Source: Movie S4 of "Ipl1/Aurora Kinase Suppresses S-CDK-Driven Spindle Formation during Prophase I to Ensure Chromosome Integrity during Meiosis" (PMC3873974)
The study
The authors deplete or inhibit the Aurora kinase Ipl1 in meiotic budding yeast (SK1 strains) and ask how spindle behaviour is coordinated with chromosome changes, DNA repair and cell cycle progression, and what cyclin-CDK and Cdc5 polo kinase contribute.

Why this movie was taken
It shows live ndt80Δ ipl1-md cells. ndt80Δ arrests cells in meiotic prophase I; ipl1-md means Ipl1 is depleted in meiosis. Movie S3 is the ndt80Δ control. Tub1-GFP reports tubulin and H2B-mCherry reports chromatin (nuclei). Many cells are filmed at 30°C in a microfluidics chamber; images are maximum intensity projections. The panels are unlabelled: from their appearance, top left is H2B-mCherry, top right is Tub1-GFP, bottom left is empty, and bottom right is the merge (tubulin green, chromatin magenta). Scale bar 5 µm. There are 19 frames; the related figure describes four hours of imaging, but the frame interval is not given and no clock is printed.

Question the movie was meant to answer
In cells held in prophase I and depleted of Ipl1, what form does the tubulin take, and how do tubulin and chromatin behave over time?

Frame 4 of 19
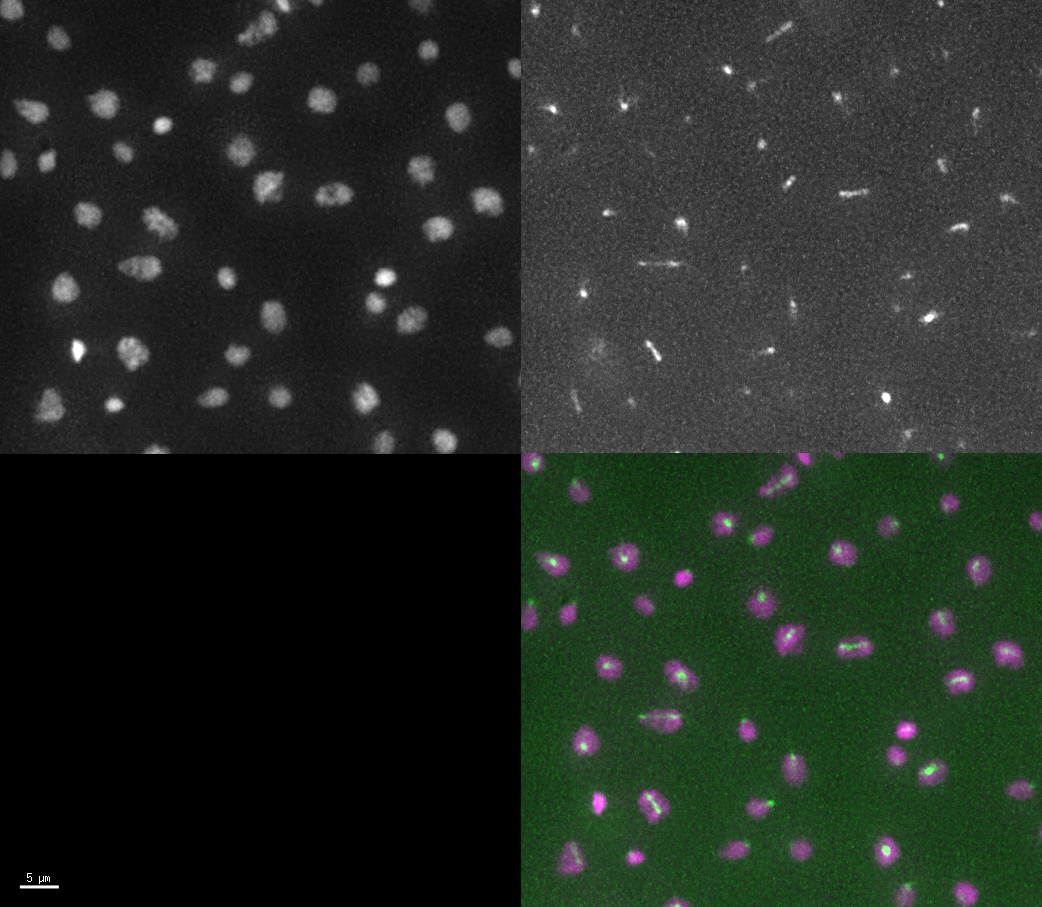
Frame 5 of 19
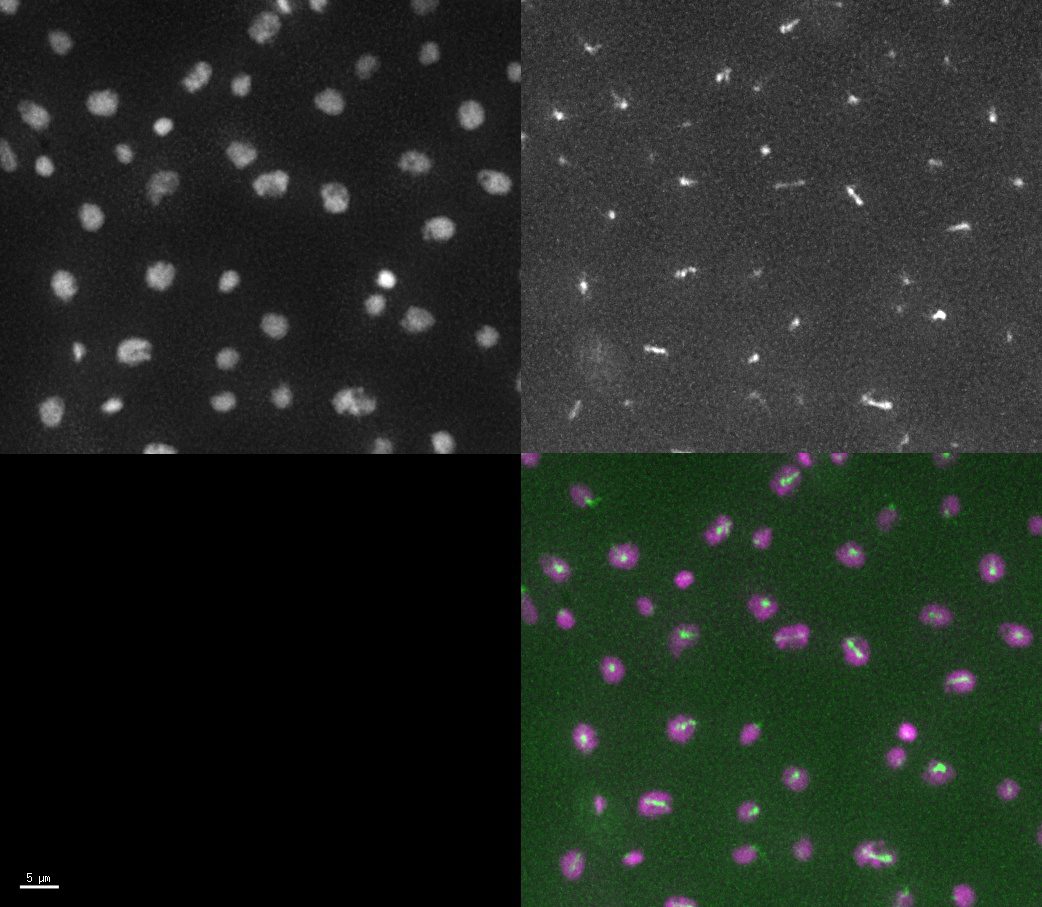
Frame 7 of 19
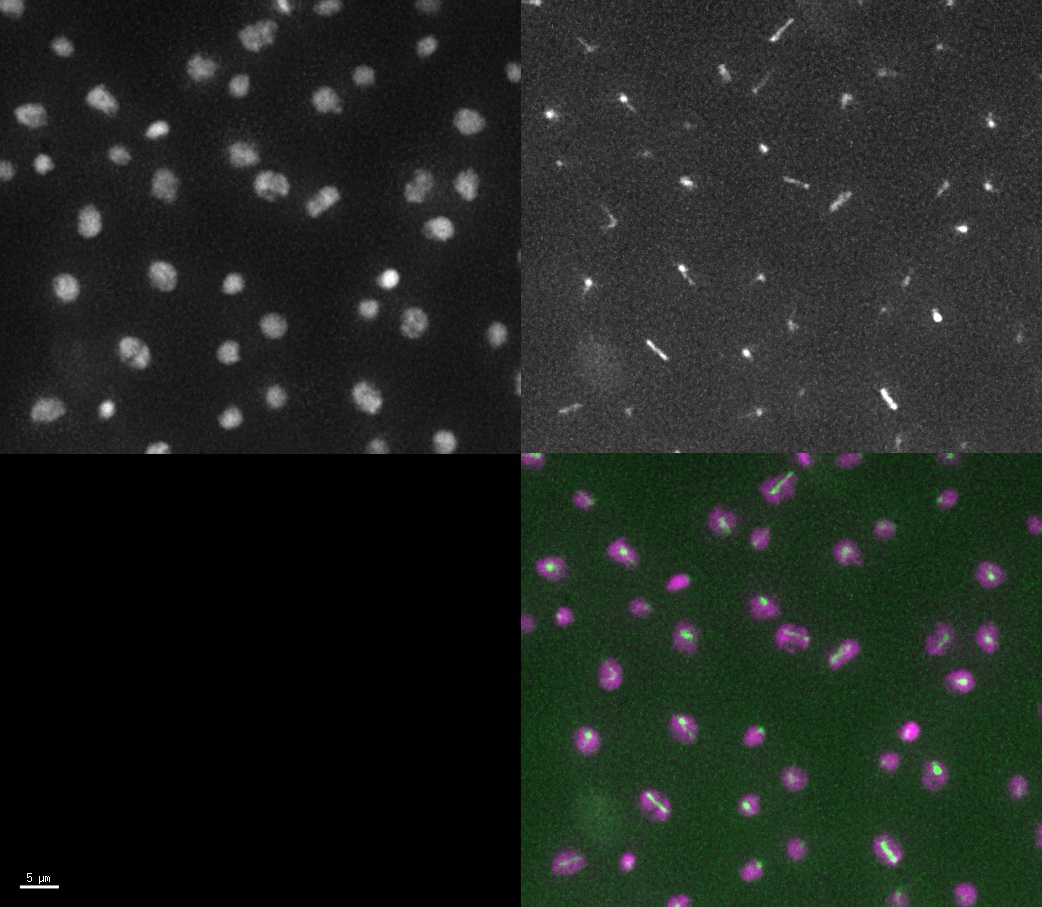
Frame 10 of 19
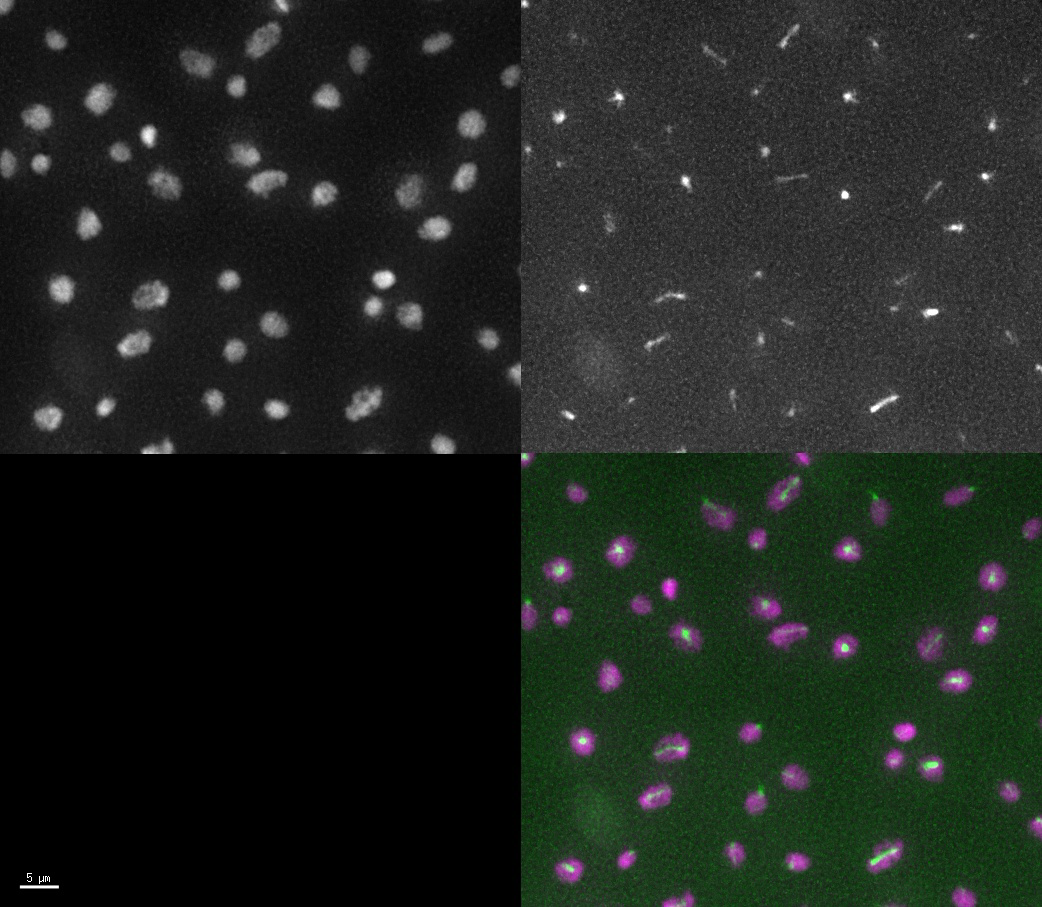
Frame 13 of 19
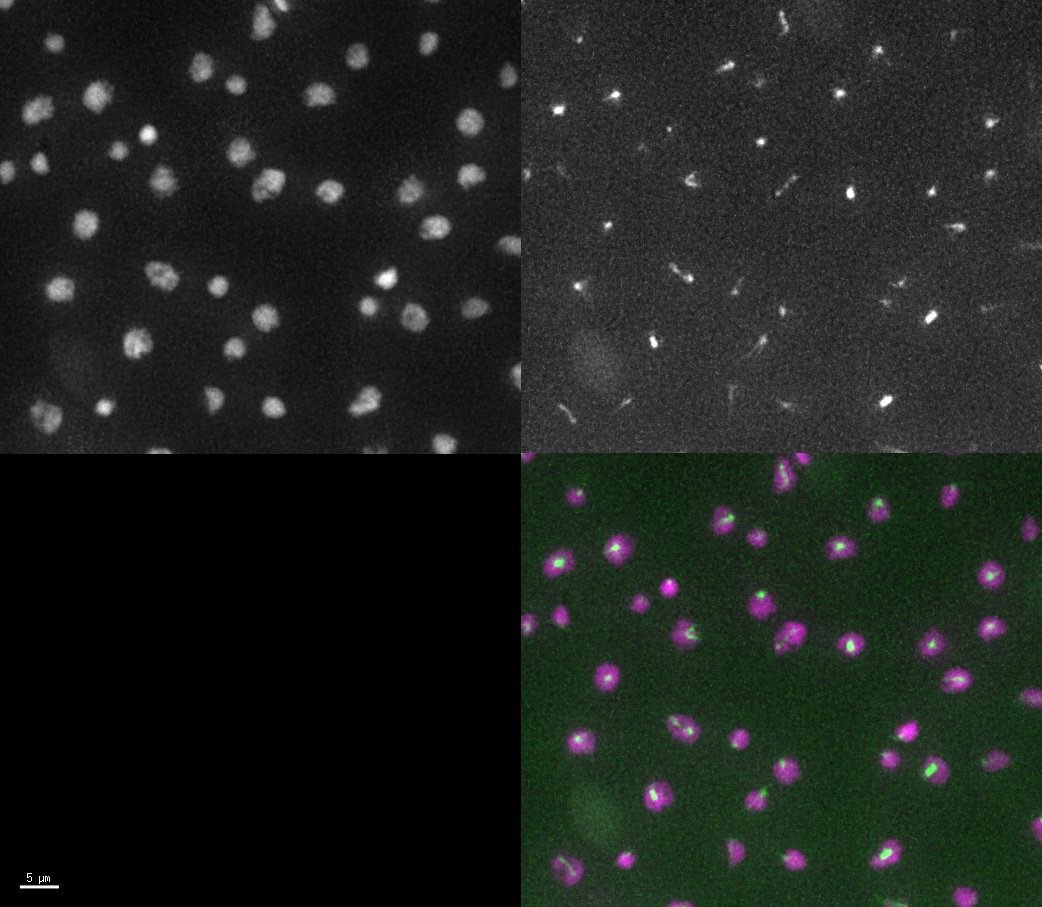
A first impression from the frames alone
One arrested cell extends and contracts its spindle repeatedly. The same cell appears to hold a long array near frames 4, 6, 9-10, 14-15 and 19, with short beaded, thick or focal forms between. Its H2B-mCherry stretches and rounds with it and never divides. Several cycles in one cell look more like a load-and-fail system (kinesin-5 sliding against an elastic intact nucleus and cohesed chromosomes, with overlaps failing) than a single unstable spindle. The repeated cycling is seen; the mechanism is inferred. The gaps between long states do not look constant, so a fixed-period clock is not implied.

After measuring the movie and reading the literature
Spindle in one arrested cell stretches, shortens repeatedly
In a yeast cell held before its first meiotic division and depleted of Aurora kinase, the one spindle appears to lengthen and shorten several times while the nucleus stretches and rounds up with it and never divides, as the source paper already reports for the same strain.

What the data cannot test comes first: the movie is a projection without pole markers, taken about every 10 minutes if the timing of Fig. 3C applies, and no movie opened perturbs motors, Ase1 or cohesion. So true pole distance, rupture and mechanism are out of reach.

Yeast lacking Ndt80 stop in meiotic prophase I with a dot of tubulin. When Ipl1 is also depleted, spindles form anyway. The first reader saw one cell whose spindle extended and contracted several times while its nucleus stretched, rounded and stayed whole.

As seen in projection, this is correct. The cell can be followed in 19 of 19 frames. Its array reaches 6.0 µm at frames 4 and 6, stays long at 8-11, is moderate at 14-15, drops to 2.8-3.0 µm at 16-18 and reaches 5.3 µm at 19. Four peaks survive five thresholds, the one at 14 only three. Nuclear long axis follows array length (rho 0.91).

Tilt is the serious rival. A tumbling 6 µm rod rarely gives so low a median (about 2%), but a 5.35 µm rod with measurement error does so in 12% of simulations, so this cell alone does not exclude it. Across seven long-spindle cells the nucleus narrows as tubulin lengthens (slope of short on long axis -0.30, between 0 for tilt and -0.5 for constant-volume stretch), favouring real deformation. Against this, the target cell's slope is only -0.22, its volume proxy rises with length, the trend is individually significant in two of seven cells, and S5 lacks it. Real length change with some tilt fits best.

In this movie 4 of 20 large nuclei reach 4.5 µm and fall by 1.5 µm at least twice; in ndt80Δ alone 0 of 30 do. Two author-chosen single cells, S5 and S8, repeat it. S7 could not be tested well.

The source paper says it directly: 'several cycles of elongation-collapse', coordinated with 'attempts at nuclear separation and relapse'. Fig. 3C shows such a cell every 10 minutes and Fig. 5F repeats it in dmc1Δ. Figures 1, 4, 6 and 8 add spindle proportions or pole timing, not cycles. The nearest other paper opened, PMC3525924, has cyclin-induced spindles in the same arrest whose sister centromeres split and rejoin, so early spindles that generate tension are known.

What is left is a handful of numbers and a sensible but untested idea about kinesin-5, overlaps and an elastic nucleus. The result is real, ordinary for this strain, and published.

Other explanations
1. Constant-length spindle only tilting: about 8% as the whole account; as a contributor, likely. Against: one isotropically tumbling 6 µm rod gives a median as low as observed in about 2% of simulated 19-frame series; short-axis trend above. For: a shorter rod of 5.35 µm with 0.4 µm measurement error gives that median in 12% of series and a 6 µm maximum in 20% (counted separately), so tilt is not firmly excluded for this cell; constant total tubulin and the rising volume proxy also fit tilt.
2. Neighbour swap: under 3%; tracking unambiguous.
3. Threshold, bleaching or focus: under 3%; main peaks survive 5 of 5 thresholds and total tubulin does not fall.
4. Nucleus shapes the spindle rather than the reverse: about 10%. Correlation gives no direction. Control nuclei without spindles show rho 0.19 only.
5. Smooth length fluctuation rather than build-up and rupture: about 50% as the description of shortening; sampling cannot decide.

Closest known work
PMC3873974 (source, opened): same strain, same cycles, same nuclear coupling. Left over: only the per-cell numbers here and the untested motor mechanism.
PMC3525924 (Miller et al. 2012; passages opened): nearest other paper. CUP-CLB1, CLB3 or CLB4 makes bipolar spindles in prophase I arrest; with CLB1 or CLB3 sister centromeres split and rejoin. Differs: cyclin-driven, and whole-spindle or nuclear cycling not described in the passages read.
PMC9018073 and PMC3190345: search openings only; fission yeast anaphase overlap stability and collapse, and cohesion restraining spindle length in S-phase arrest.
Earlier reports of Ipl1-depletion spindles in ndt80Δ (the source's refs 23, 24) were not found in searches or read.

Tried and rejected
S6 was first measured with a wrong bar (false 10 µm). Rescaled to its 2 µm bar, the median is 1.3 µm, but 4 of 110 measurements exceed 3 µm and were not inspected individually; frames viewed show dots. S5 was also rescaled. S7 tracking kept 6 cells, of which only 1 large, with no repeated falls; not relied on. Total tubulin does not discriminate tilt. The KS test against a tumbling rod (p = 0.0006) ignores measurement error, so the simulation in a check replaces it. My first count of 7 of 20 cycling cells included short arrays and is narrowed to 4 of 20. One script failed on a typing error. No fixed period.

